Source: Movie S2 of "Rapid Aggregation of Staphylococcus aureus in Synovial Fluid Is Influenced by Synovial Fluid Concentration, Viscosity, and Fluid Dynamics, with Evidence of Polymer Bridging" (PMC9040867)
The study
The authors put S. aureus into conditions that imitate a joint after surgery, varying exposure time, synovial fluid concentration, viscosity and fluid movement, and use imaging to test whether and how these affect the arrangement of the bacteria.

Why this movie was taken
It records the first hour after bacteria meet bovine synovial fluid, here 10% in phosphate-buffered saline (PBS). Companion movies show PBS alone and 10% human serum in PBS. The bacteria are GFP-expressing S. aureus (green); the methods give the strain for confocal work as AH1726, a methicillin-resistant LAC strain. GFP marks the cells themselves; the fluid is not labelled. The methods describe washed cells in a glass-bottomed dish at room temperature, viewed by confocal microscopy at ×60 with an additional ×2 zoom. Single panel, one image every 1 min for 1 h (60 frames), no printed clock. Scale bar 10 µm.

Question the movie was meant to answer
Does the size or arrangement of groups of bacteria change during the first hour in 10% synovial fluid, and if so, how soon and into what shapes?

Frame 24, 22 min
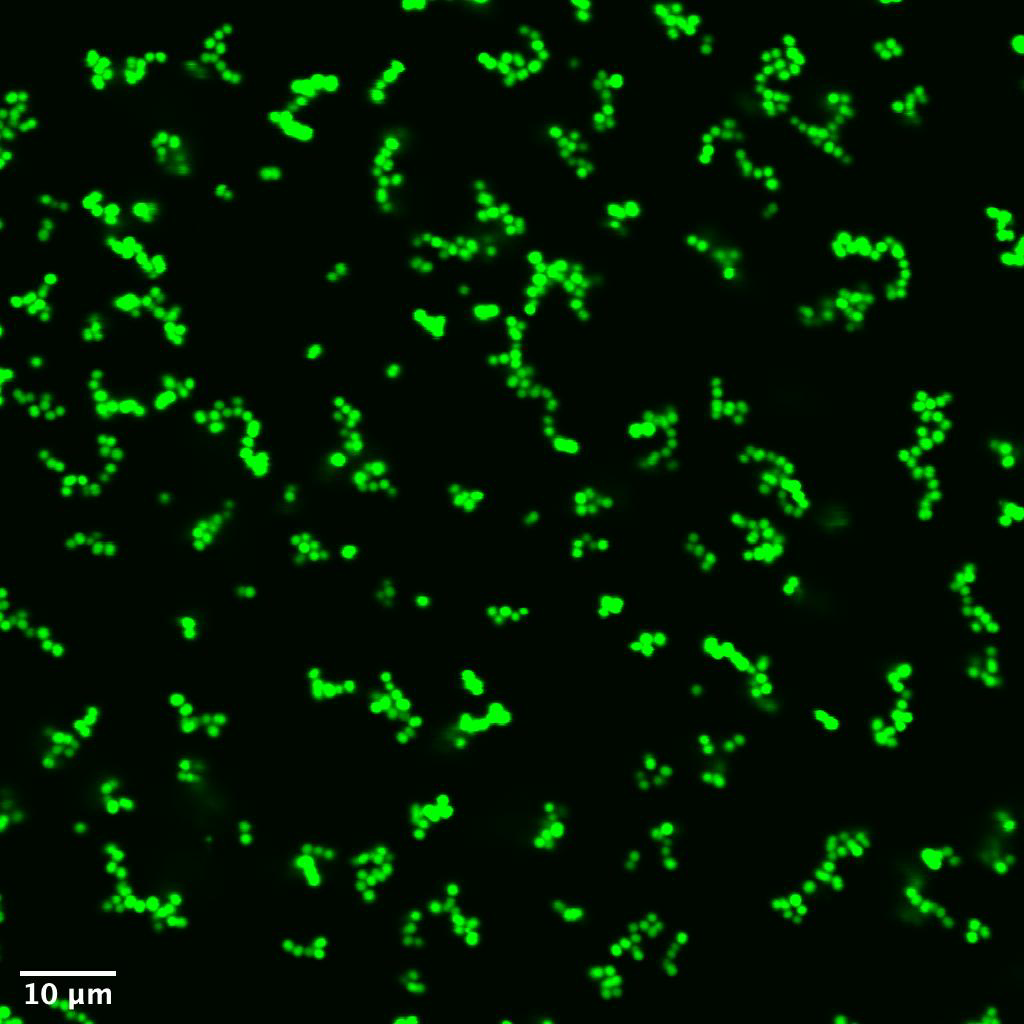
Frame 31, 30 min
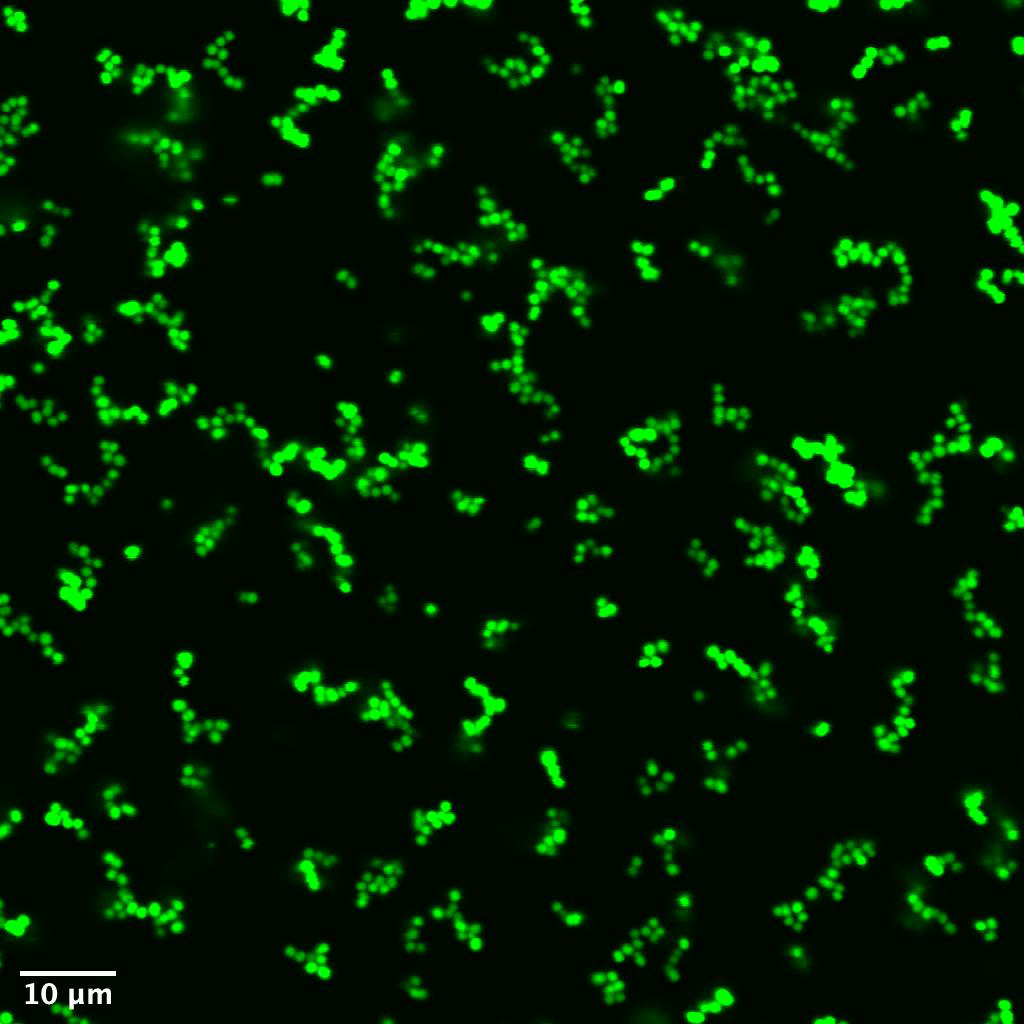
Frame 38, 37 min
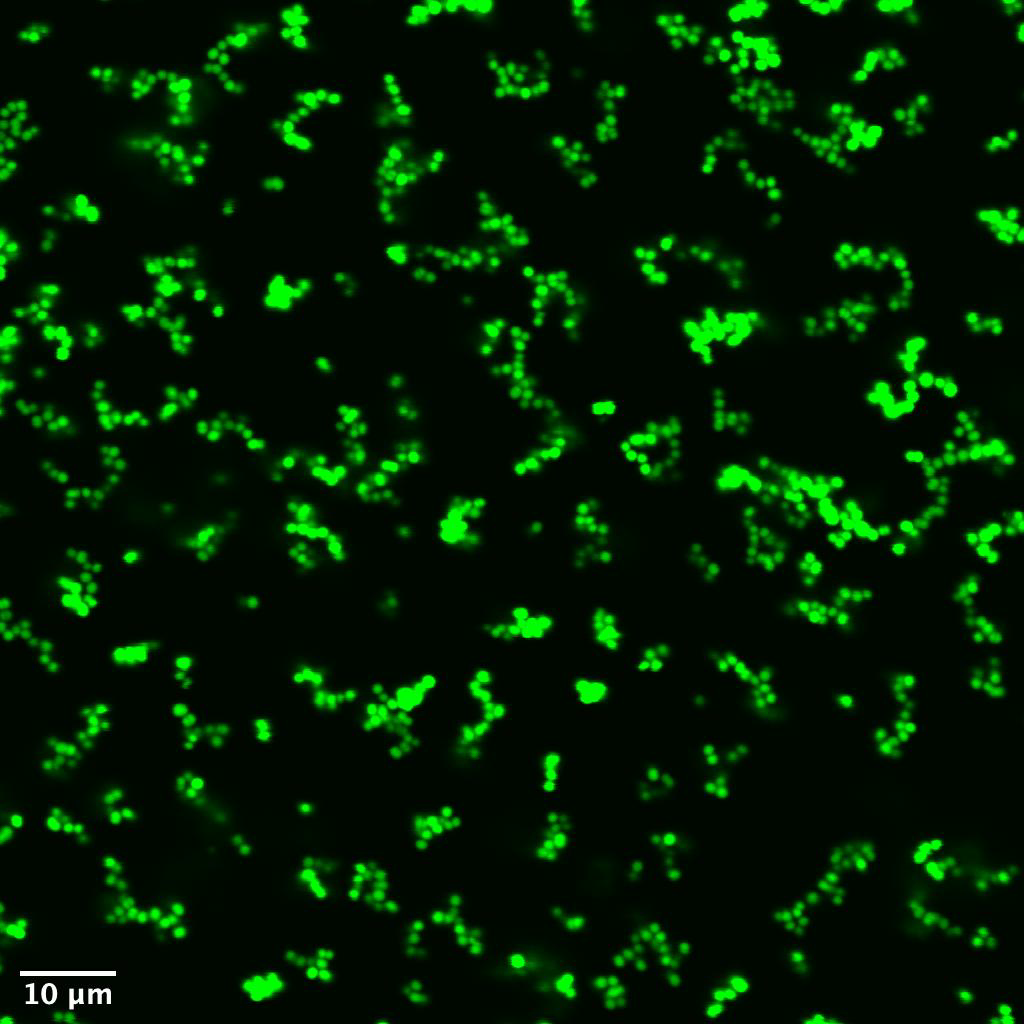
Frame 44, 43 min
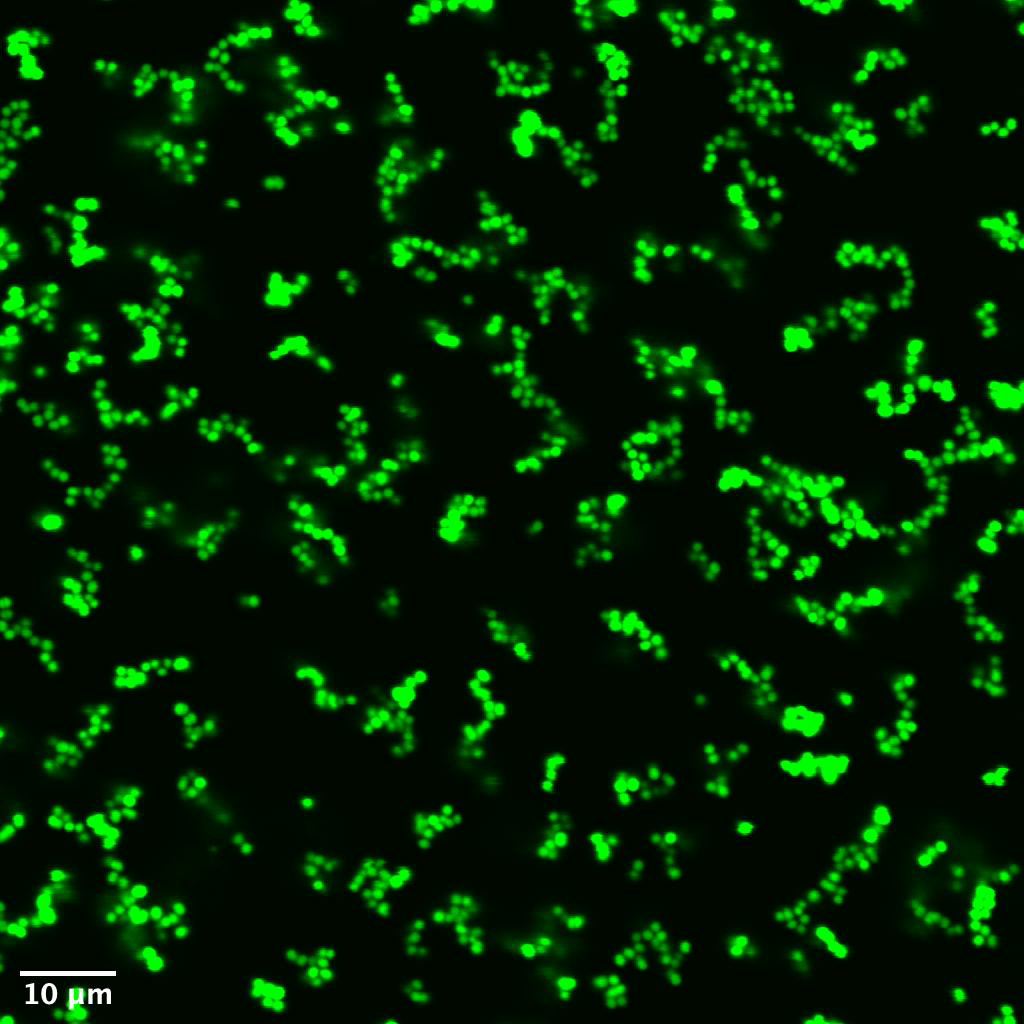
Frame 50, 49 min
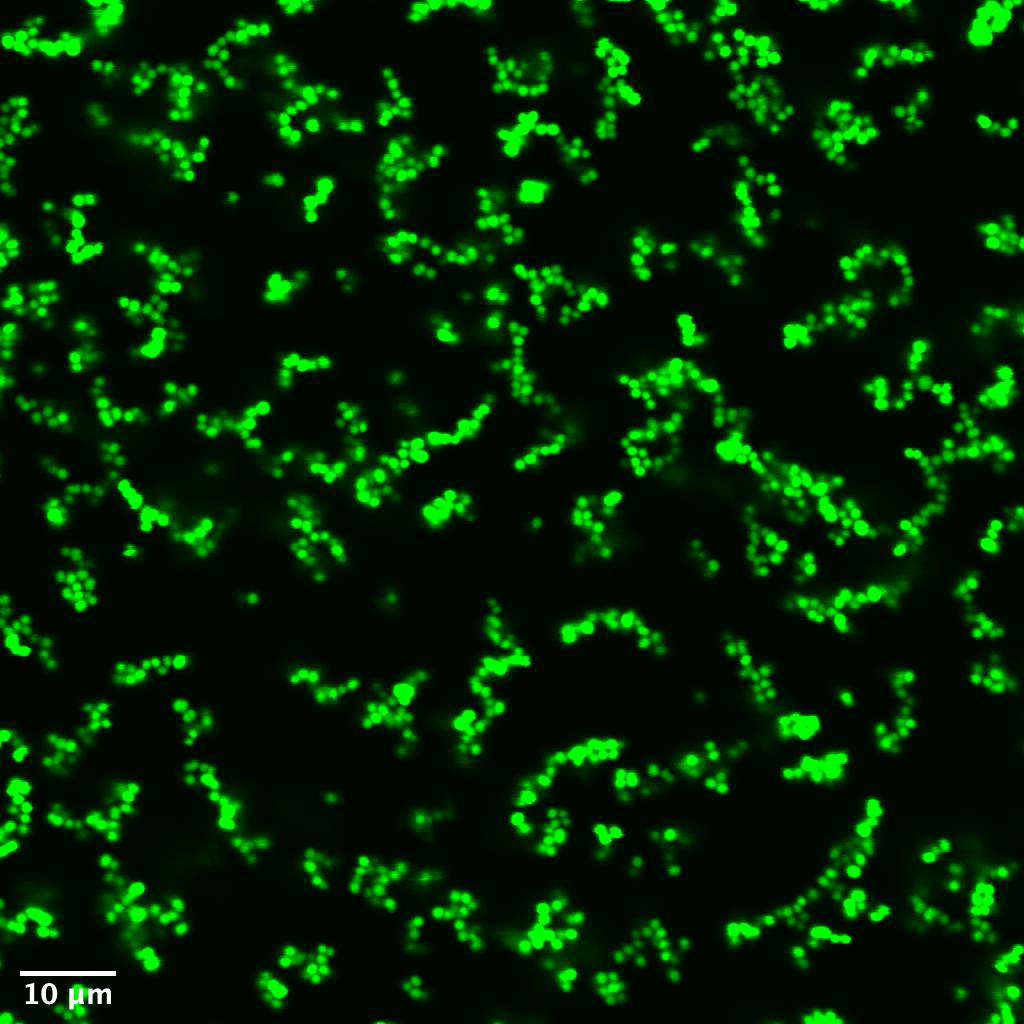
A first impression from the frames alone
Some one-cell-wide links persist for 20 to 40 min, so width alone does not set contact strength. Seen: the zigzag holds in near single file from 18 min, although its upper arm bends. The thin link to the large network appears at about 39 min and is still there at 59 min. Earlier notes tied failure to narrow contacts, but several losses involved visitors that had been attached for only one or a few minutes. Inference: contact age (more adhesin bonds forming) or anchoring to glass may matter more than width. The pair lost at 30 min after about 19 min of attachment argues that age is not sufficient.

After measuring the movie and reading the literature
Long-lasting thin bacterial links prove little about strength
One thin chain of bacteria in synovial fluid did last about 40 minutes, but tracked bacteria that are not joined at all keep their spacing almost as well as joined ones, so a link that merely lasts tells us little about how strongly its cells hold.

What cannot be answered comes first. Strength needs a known pull; this movie has none, no depth stack, and no mutant or non-stick glass. The break-rate-by-age test proposed by the reader failed its own check.

Of the two links named, one is real. An upper chain swings down and joins a lower chain at frame 20. Its single-file lower arm is recognisable to frame 60, though blurred at frames 33-36. The upper part reorganises at frames 29-31 without the chain coming apart. The other link, to the large network, begins as two bright cells landing on the chain's foot at frame 37, with dim unfocused bodies and a dark gap beyond. Its darkest point has brightness 15-43 until frame 55, against 92-148 at the adjoining true junction, and reaches 55-69 only at the end. Overlap in depth is the simpler reading for most of that time.

Does lasting imply strong contact? The two sides of the network link change relative position by at most about 0.3 µm in 22 min, so no pull is visible. I then compared cells that were joined with cells that were not. In synovial fluid, 49 of 86 pairs never in the same bright body kept their spacing, against 960 of 1,623 joined pairs at similar distances. In PBS, 538 of 810 unjoined pairs did, and the one single-file row I inspected lasted about 25 min with gaps between some of its cells. Steady spacing is therefore possible without a contact. That the glass holds the cells is inferred.

Some results go the other way. Close joined pairs in synovial fluid are somewhat steadier, 355 of 537, than unjoined pairs, and this is not so in PBS, as real binding would give. The raw split rate falls with age at every neighbour count, but it falls in PBS too, most inspected splits looked false, and early loss of weak visitors would look the same. Long tracks also favour still cells: 10 of 53 lone cells qualified. These claims cover tracked cells in these two movies only.

The source paper plots growing size and branch length (Figs 1, 2) and compares the branches with colloids that stick on collision. Thin lasting arms fit that picture. It does not time contacts. What is left as new is a control, not a finding: here, persistence is a poor measure of contact strength.

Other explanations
1. Contact ageing (more adhesin bridges with time). FOR: raw split rate falls with age at every neighbour count, about 3.8 to 1.4 per 1000 pair-frames at ≤1.3 neighbours. AGAINST: most inspected splits were false; PBS falls too (1.6 to 0 per 1000); weakly held visitors leaving early give the same curve. About 10%.
2. Strong or near-irreversible sticking from the start. FOR: zigzag hinges but holds; close joined pairs a little steadier in synovial fluid only. AGAINST: no load; unjoined pairs are nearly as steady. About 15%, may coexist with immobility.
3. Overlap in depth, for the network link only. FOR: brightness 15-43 in frames 37-55, dim changing bodies. AGAINST: 55-69 in frames 56-60. About 65% for that link.
4. Sister cells unseparated after division: may explain some pairs, not the chain, which joins by collision. Under 5%.

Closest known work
Nearest opened: PMC9040867, the source. Same movie; branched aggregates likened to DLCA/RLCA, for which lasting thin arms are expected (this last step is my inference). Differs: no single contact is timed.
PMC8298462 (opened passages): S. aureus aggregation reversed by pH. Same organism and question of reversibility; different trigger, no contact tracking.
PMC8277829 (opened passages): simulated colloidal gels; bond lifetime depends on deformation rate and is treated with contact number and stress. Same physical idea; not bacteria.
PMC9802226 (opened passages): single-molecule forces of S. epidermidis Aap cell-cell adhesion; different species and adhesin.
PMC7164621 (opened passages): synovial-fluid exposure lowered surface attachment under flow; no contact lifetimes in passages returned.
PMC7591895, PMC7330015: abstract openings only; force-dependent adhesin bonds.
Left as new: only a control measurement, that unjoined pairs keep spacing nearly as well as joined ones in this movie. No new biology is claimed. The searches found no paper timing single cell-cell contacts in synovial fluid.

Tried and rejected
Contact survival by age, neighbours and motion: flagged the zigzag joining and swing but also called standing contacts lost; most of 24 inspected splits looked false. A first joined/separated comparison gave 340 of 517 touching and 80 of 122 separated pairs steady, both 66%, but separated pairs could belong to one aggregate, so it was replaced by the body-based test. Pairs share cells, so counts are not independent and no p-value is given. Focus: frame 32 to 33 has the largest frame difference after frame 2, 15.87, with a median tile shift of 2 px and 1 px, probably a focus change. Saturation of bright cells can hide gaps. The "pair lost at 30 min" has no stated position and was not identified.

